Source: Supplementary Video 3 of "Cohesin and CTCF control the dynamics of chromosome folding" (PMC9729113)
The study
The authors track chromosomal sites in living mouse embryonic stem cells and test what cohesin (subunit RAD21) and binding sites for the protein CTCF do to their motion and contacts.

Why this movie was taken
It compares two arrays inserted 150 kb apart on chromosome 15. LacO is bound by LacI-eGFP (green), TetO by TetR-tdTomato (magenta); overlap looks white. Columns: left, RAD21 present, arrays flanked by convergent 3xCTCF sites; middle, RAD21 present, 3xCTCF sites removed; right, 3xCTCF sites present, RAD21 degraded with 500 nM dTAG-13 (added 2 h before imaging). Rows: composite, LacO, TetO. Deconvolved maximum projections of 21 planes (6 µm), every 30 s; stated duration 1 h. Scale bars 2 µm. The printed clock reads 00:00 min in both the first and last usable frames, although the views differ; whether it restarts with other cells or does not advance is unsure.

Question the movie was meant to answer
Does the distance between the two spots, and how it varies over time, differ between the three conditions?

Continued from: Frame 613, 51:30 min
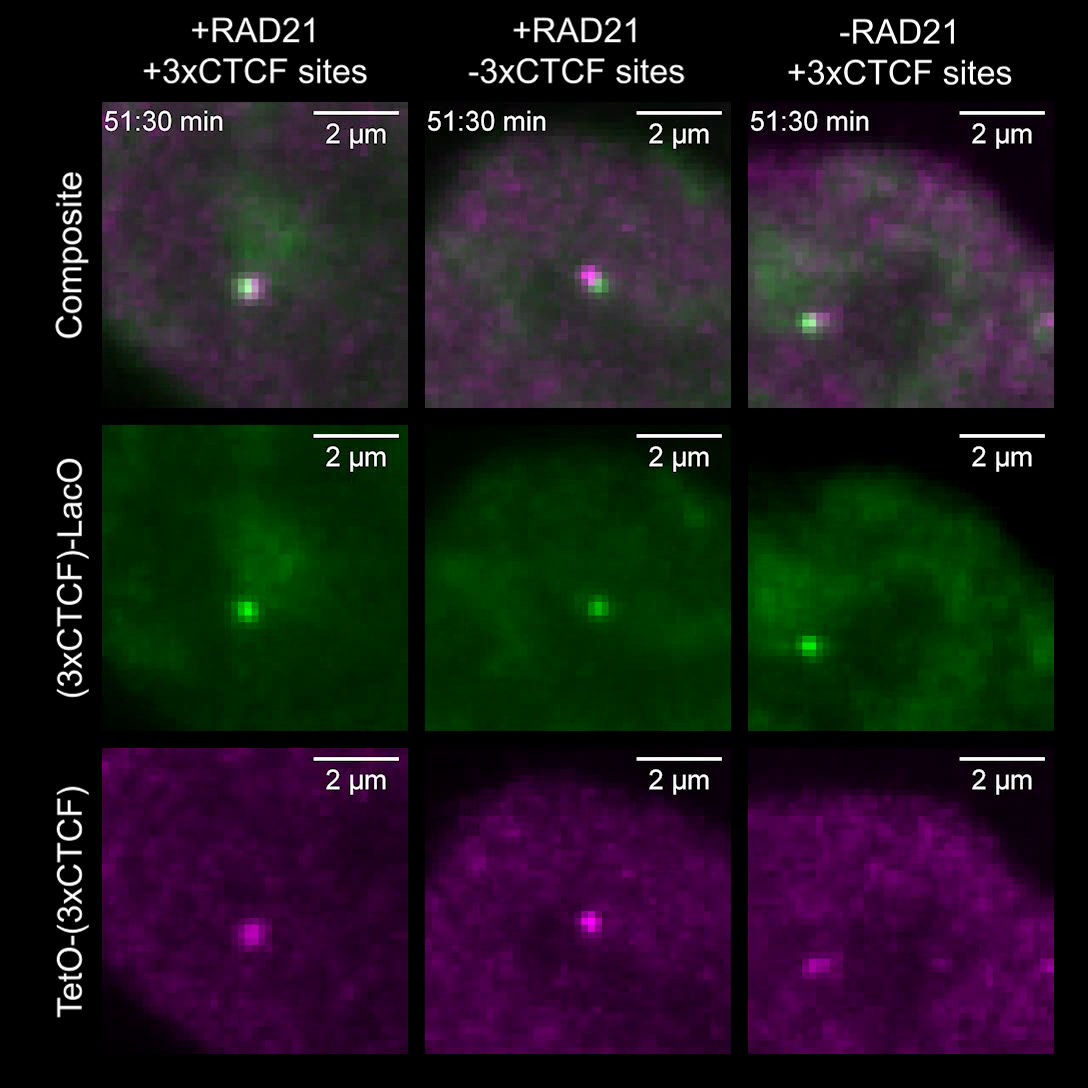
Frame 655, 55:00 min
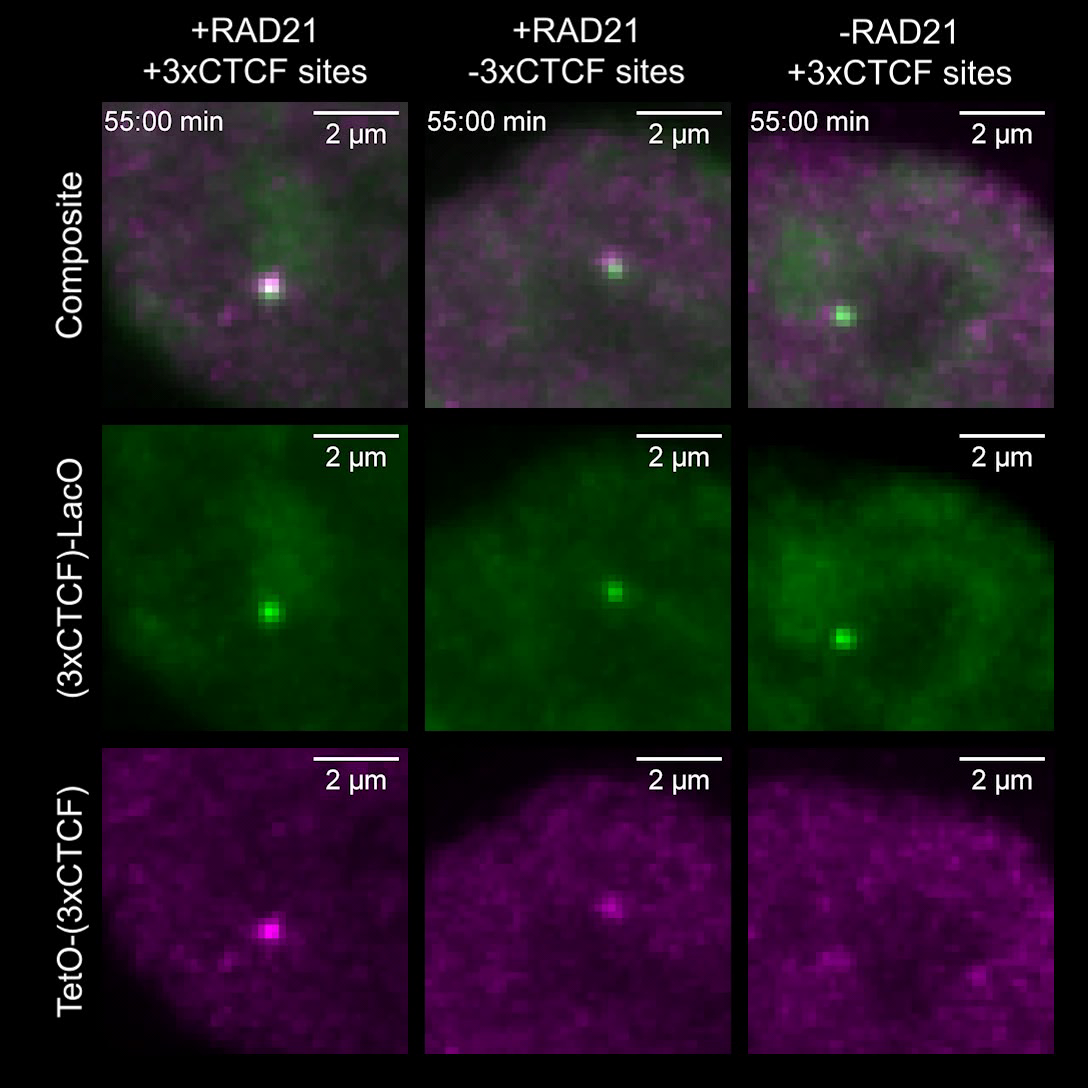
The RAD21-depleted fibre changes its folding again, reorienting as much as it opens, with no sign of a lasting hold. Its arrays lie about 0.25 µm apart at 52:00, near 0.4 µm at 53:00–53:30, then close to about 0.15 µm at 54:00; TetO is compact and bright at each of the last three points, so this closure within 30 s is secure. TetO swings around LacO throughout, as thermal motion of an unextruded polymer would allow. By 55:00 TetO almost sinks into the nuclear background, so the lone LacO spot shows neither contact nor opening.

With cohesin but no CTCF sites, the gap eases from nearly 0.3 µm to about 0.15–0.25 µm and TetO stays on the same side of LacO. Extrusion without engineered barriers may keep the segment compact without closing it, though slow polymer relaxation could give the same range.

With both, the locus travels about 0.5 µm, partly with its surroundings, while the arrays stay within about 0.15 µm. The small gap persists as the pair moves, compatible with cohesin still holding the anchors, but a compact fibre is not excluded.

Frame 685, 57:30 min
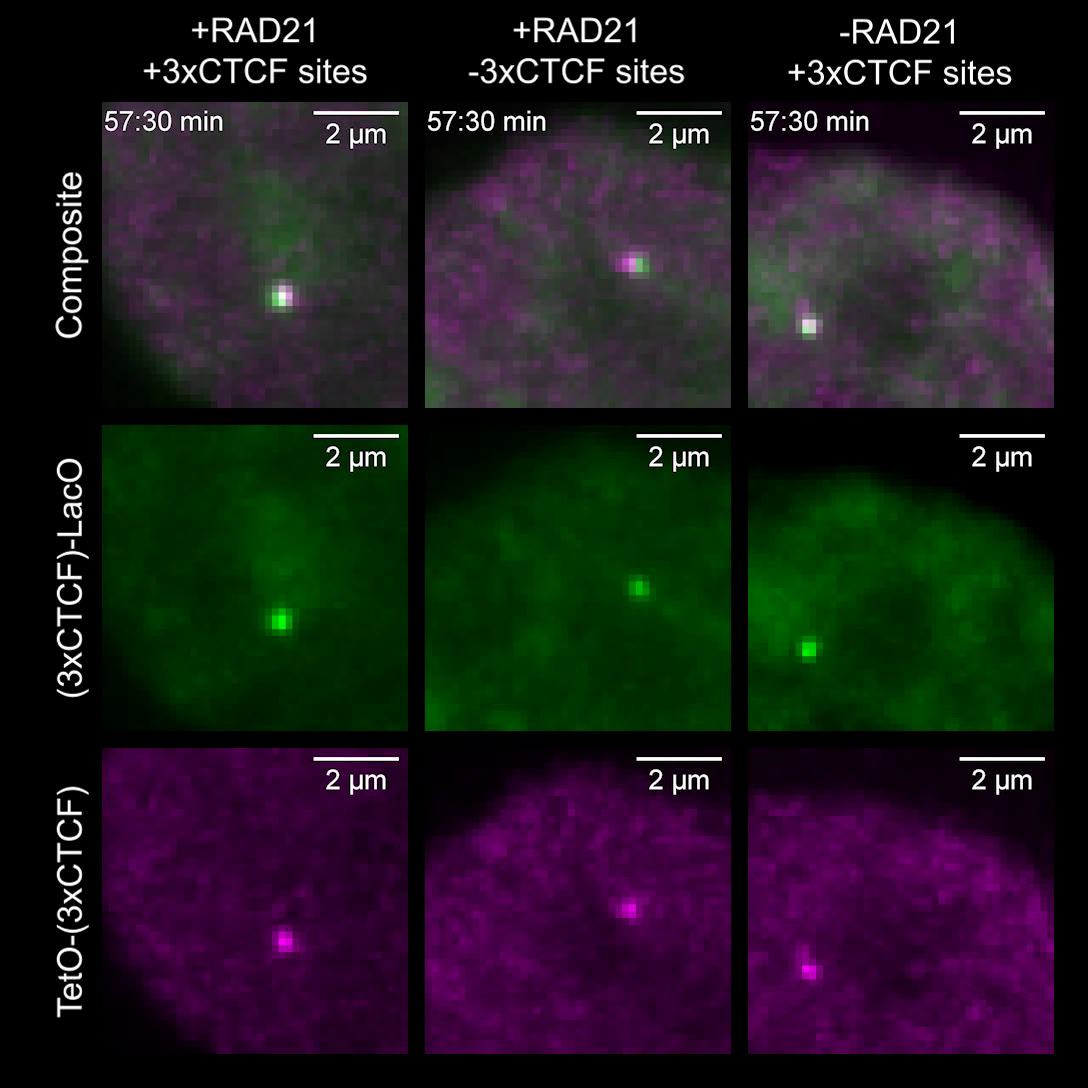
The RAD21-depleted fibre folds back to a close configuration, so losing cohesin does not stop the arrays from meeting. TetO reappears compact within about 0.1 µm of LacO at 55:30, dims at 56:00, lies about 0.2 µm away at 56:30, then coincides with LacO at 57:30, when both signals are sharp enough to trust. The locus moves almost 0.9 µm over this interval, much of it with the surrounding nucleus. Such a brief closing and loosening fits chance encounters of unextruded chromatin, though residual cohesin is not excluded.

With cohesin but no CTCF sites, the pair wavers between about 0.1 and 0.2 µm, nearly meets at 57:00 with TetO weak, then reopens to 0.25 µm. This suits compaction without a fixed anchor.

With both, the arrays travel about 0.4 µm yet stay within about 0.1 µm, as a held loop would. At this instant the depleted pair is at least as close as the anchored one, so the cells are distinguished by how long proximity lasts.

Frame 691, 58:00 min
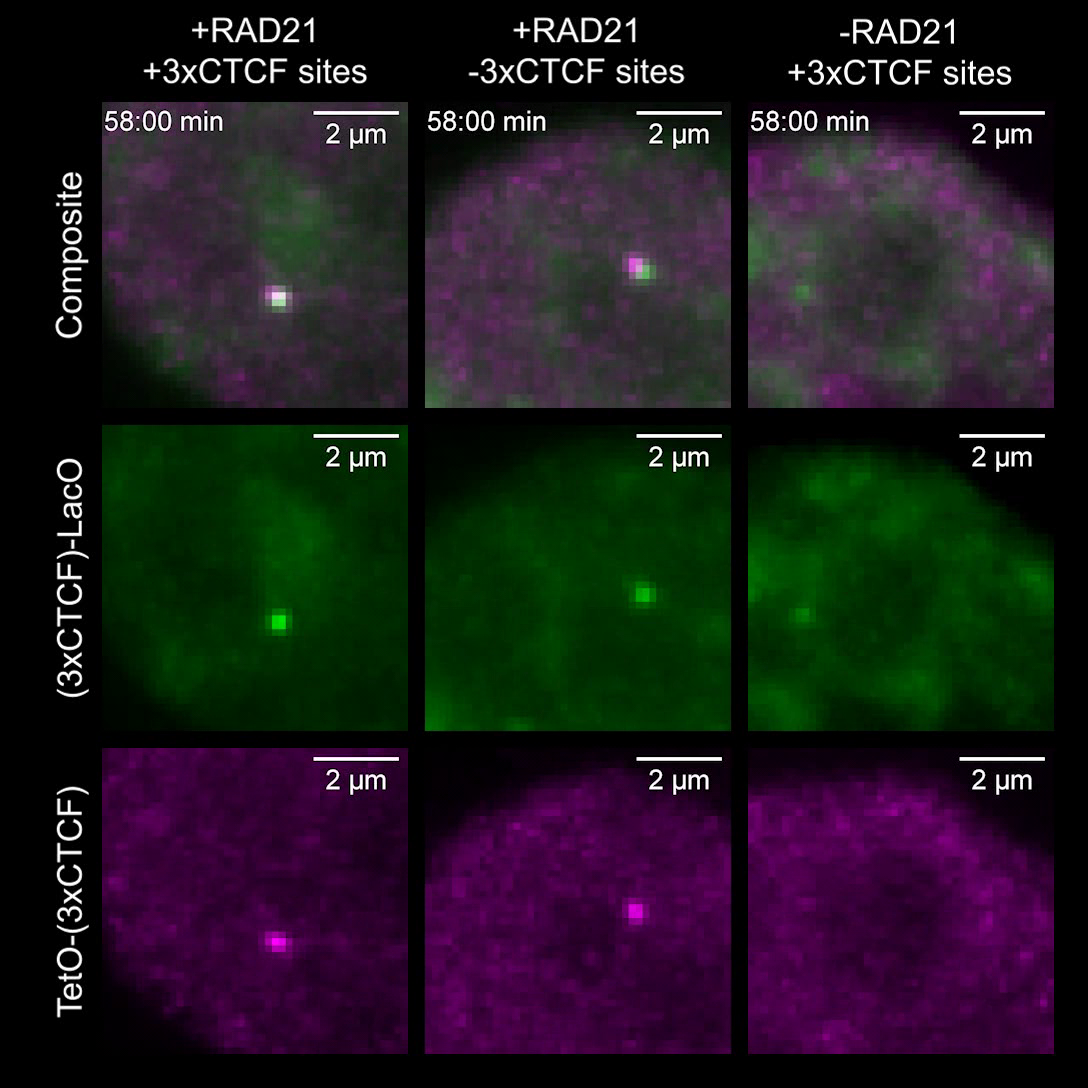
The RAD21-depleted cell moves as a whole, so the fate of its close encounter at 57:30 cannot be followed. Within 30 s LacO dims and shifts about 0.8 µm, the nuclear edge shifts in the same direction by a similar amount, and TetO sinks into the nuclear background. Both arrays weakening together while the nuclear texture also changes suggests that the nucleus shifted or tilted, carrying the locus toward the edge of the imaged depth. The missing TetO therefore shows neither separation nor loss of TetR binding.

With cohesin but no CTCF sites, the gap stays near 0.2–0.25 µm while TetO turns slightly around LacO. The fibre reorients more than it opens, as a compact but unanchored segment might.

With both, the arrays come to near-coincidence, within about 0.05–0.1 µm. This continues the persistent proximity expected of a cohesin-held loop, though the change is at the measurement limit.

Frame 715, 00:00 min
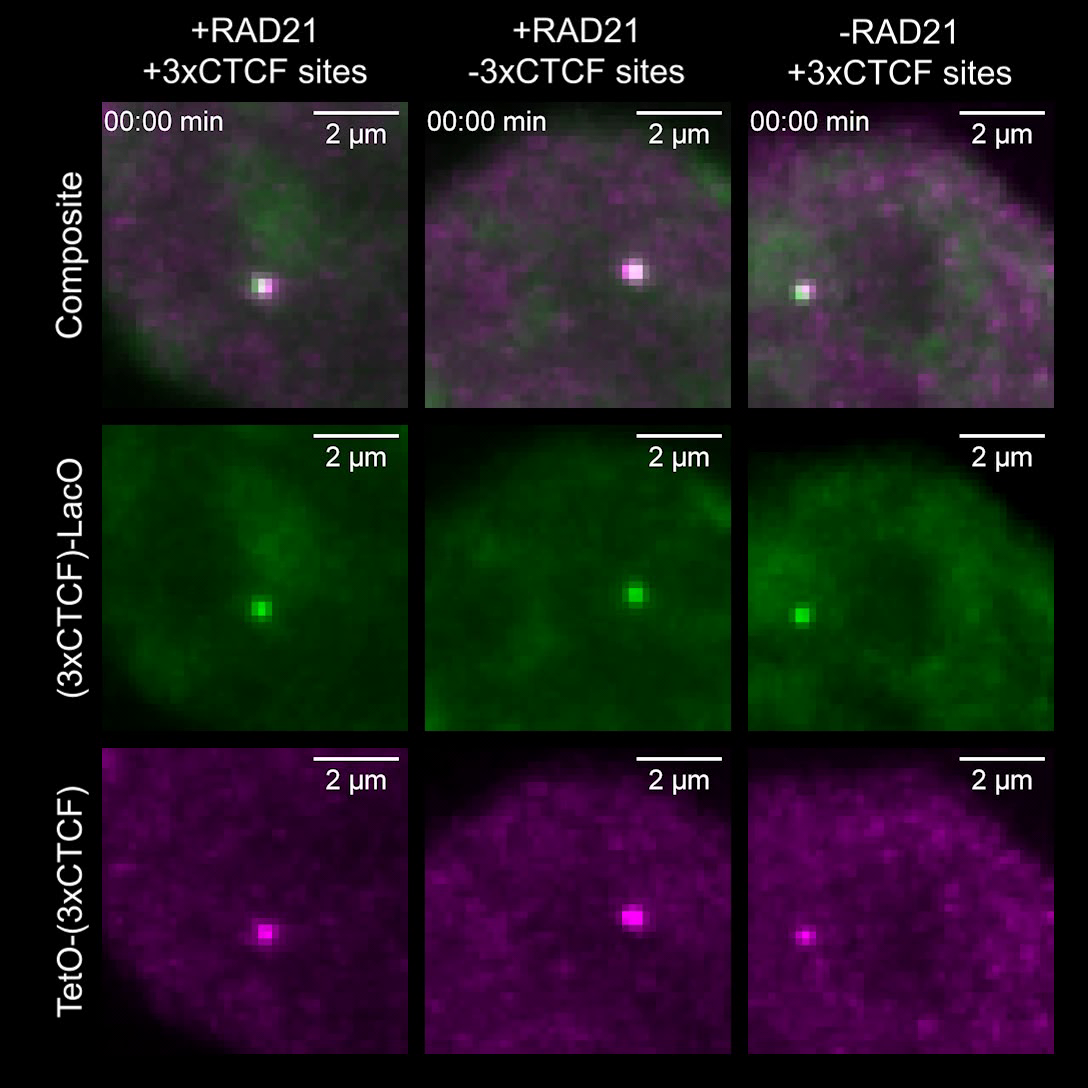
The RAD21-depleted fibre is in a close configuration again, showing that two loci 150 kb apart can meet without cohesin. LacO brightens and TetO faintly returns by 58:30, supporting the reading that the locus had left focus. The arrays then stay within about 0.1 µm to the end, TetO being clearest at 59:30. Thermal motion can explain this short spell, though residual cohesin cannot be excluded.

With cohesin but no CTCF sites, the gap widens to about 0.3 µm at 58:30, drops to 0.1 µm within 30 s and ends in near-coincidence, as brief unanchored extrusion or chance could produce. With both, the arrays stay about 0.1–0.15 µm apart while moving 0.5 µm. The same cells continue from 59:30, so 00:00 is 60 min with the clock rolled over.

All three pairs thus end close, and the difference lies in their histories: within about 0.2 µm at nearly every sample with both, typically 0.2 µm with brief openings to 0.4–0.45 µm without sites, and a long spell around 0.4 µm reaching nearly 0.9 µm without RAD21. This fits cohesin compacting the segment and CTCF stabilising contact, but it is one cell per condition.

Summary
The LacO–TetO gap reports how 150 kb of chromatin is folded. From other work, cohesin extrudes loops, convergent CTCF sites stall it, and without RAD21 the fibre mainly follows polymer motion. Cohesin, CTCF and loops are not visible here.

With cohesin and CTCF sites, the projected gap has a median near 0.11 µm and stays below 0.2 µm in 97% of samples, even as the locus travels almost 0.9 µm by 30:00, partly with its surroundings. One sample, at 17:00, reaches 0.3 µm. Both signals weaken at 6:30, probably through loss of focus.

With cohesin but no sites, the median is about 0.21 µm. TetO settles on one side of LacO after 6:30; the gap opens to 0.4 µm at 18:00 and 0.45 µm at 42:30, closes to 0.1 µm from 47:00 to 49:30, and ends in near-coincidence.

Without RAD21, the median is about 0.29 µm. The arrays meet and part until 17:00, opening to 0.5 µm at 12:30. From 17:30 to 41:30 they stay mostly 0.3–0.5 µm apart, reaching nearly 0.9 µm at 21:30 and never closer than 0.2 µm. They close by 42:00, wander again and end together. The final 00:00 is 60 min, because the same cells continue and the clock rolls over.

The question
The movie answers partly. Yes, these three cells differ: the gap is smallest and steadiest with cohesin and sites, intermediate without sites, and widest and most variable without RAD21 (standard deviations about 0.05, 0.09 and 0.16 µm). The clearest evidence is the depleted cell's long opening, including compact TetO spots at 21:30, 27:00, 34:30 and 40:00.

Single frames mislead: at 57:30 and 60 min the depleted pair is as close as the anchored one. The cohesin-containing cells differ mainly in their standing offset and in the site-less cell's few excursions; around its own mean offset each pair scatters by less than 0.1 µm. An offset of about 0.1 µm could be channel misalignment. The site-less offset is probably real, because it is absent at 2–6 min and shrinks at 47:00–49:30.

An hour of proximity need not be one loop: cohesin stays bound for about 22 min and CTCF for 1–2 min (PMC5446243), and in human cells domain anchors come close for only 6–19 min at a time (PMC12695666). Repeated looping or a compact fibre would also fit. One cell per condition, projected distances and faint TetO prevent generalising or measuring loop lifetime.

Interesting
First, the RAD21-depleted fibre stayed open for over 20 min, then halved its gap within 30 s and flickered open and closed. Fast fluctuations seem to ride on a slower change, perhaps slow relaxation in crowded chromatin. The long opening is well supported; the cause is not, and a tilting nucleus could also change the projected gap. Tracking many cells in 3D, with autocorrelation of the separation vector and graded RAD21 depletion, would test it.

Second, TetO sometimes stretches. It forms two weak lobes at 11:00 in the site-less cell, about 0.8 µm apart while LacO stays single, and looks drawn out or double at 18:00 and 22:30 in the depleted cell. This could be local decompaction, separated sister copies or movement during the z-stack. Confidence is low. Faster imaging, a cell-cycle marker and swapped fluorophores would separate these.

Third, a diffuse zone enriched in LacI-eGFP lies beside the locus in the anchored and depleted cells throughout, and in the depleted cell a rounded zone poor in both proteins comes to lie on the other side. Either could be a nuclear compartment constraining the locus, or the first could be non-specific LacI-eGFP accumulation. The whole-nucleus view of the anchored cell in Supplementary Video 2 shows other LacI-rich patches away from the locus, so the enrichment is not specific to it. Projection could create the association, and the identities are guesses. A nucleolar marker and 3D distances across cells would test it.

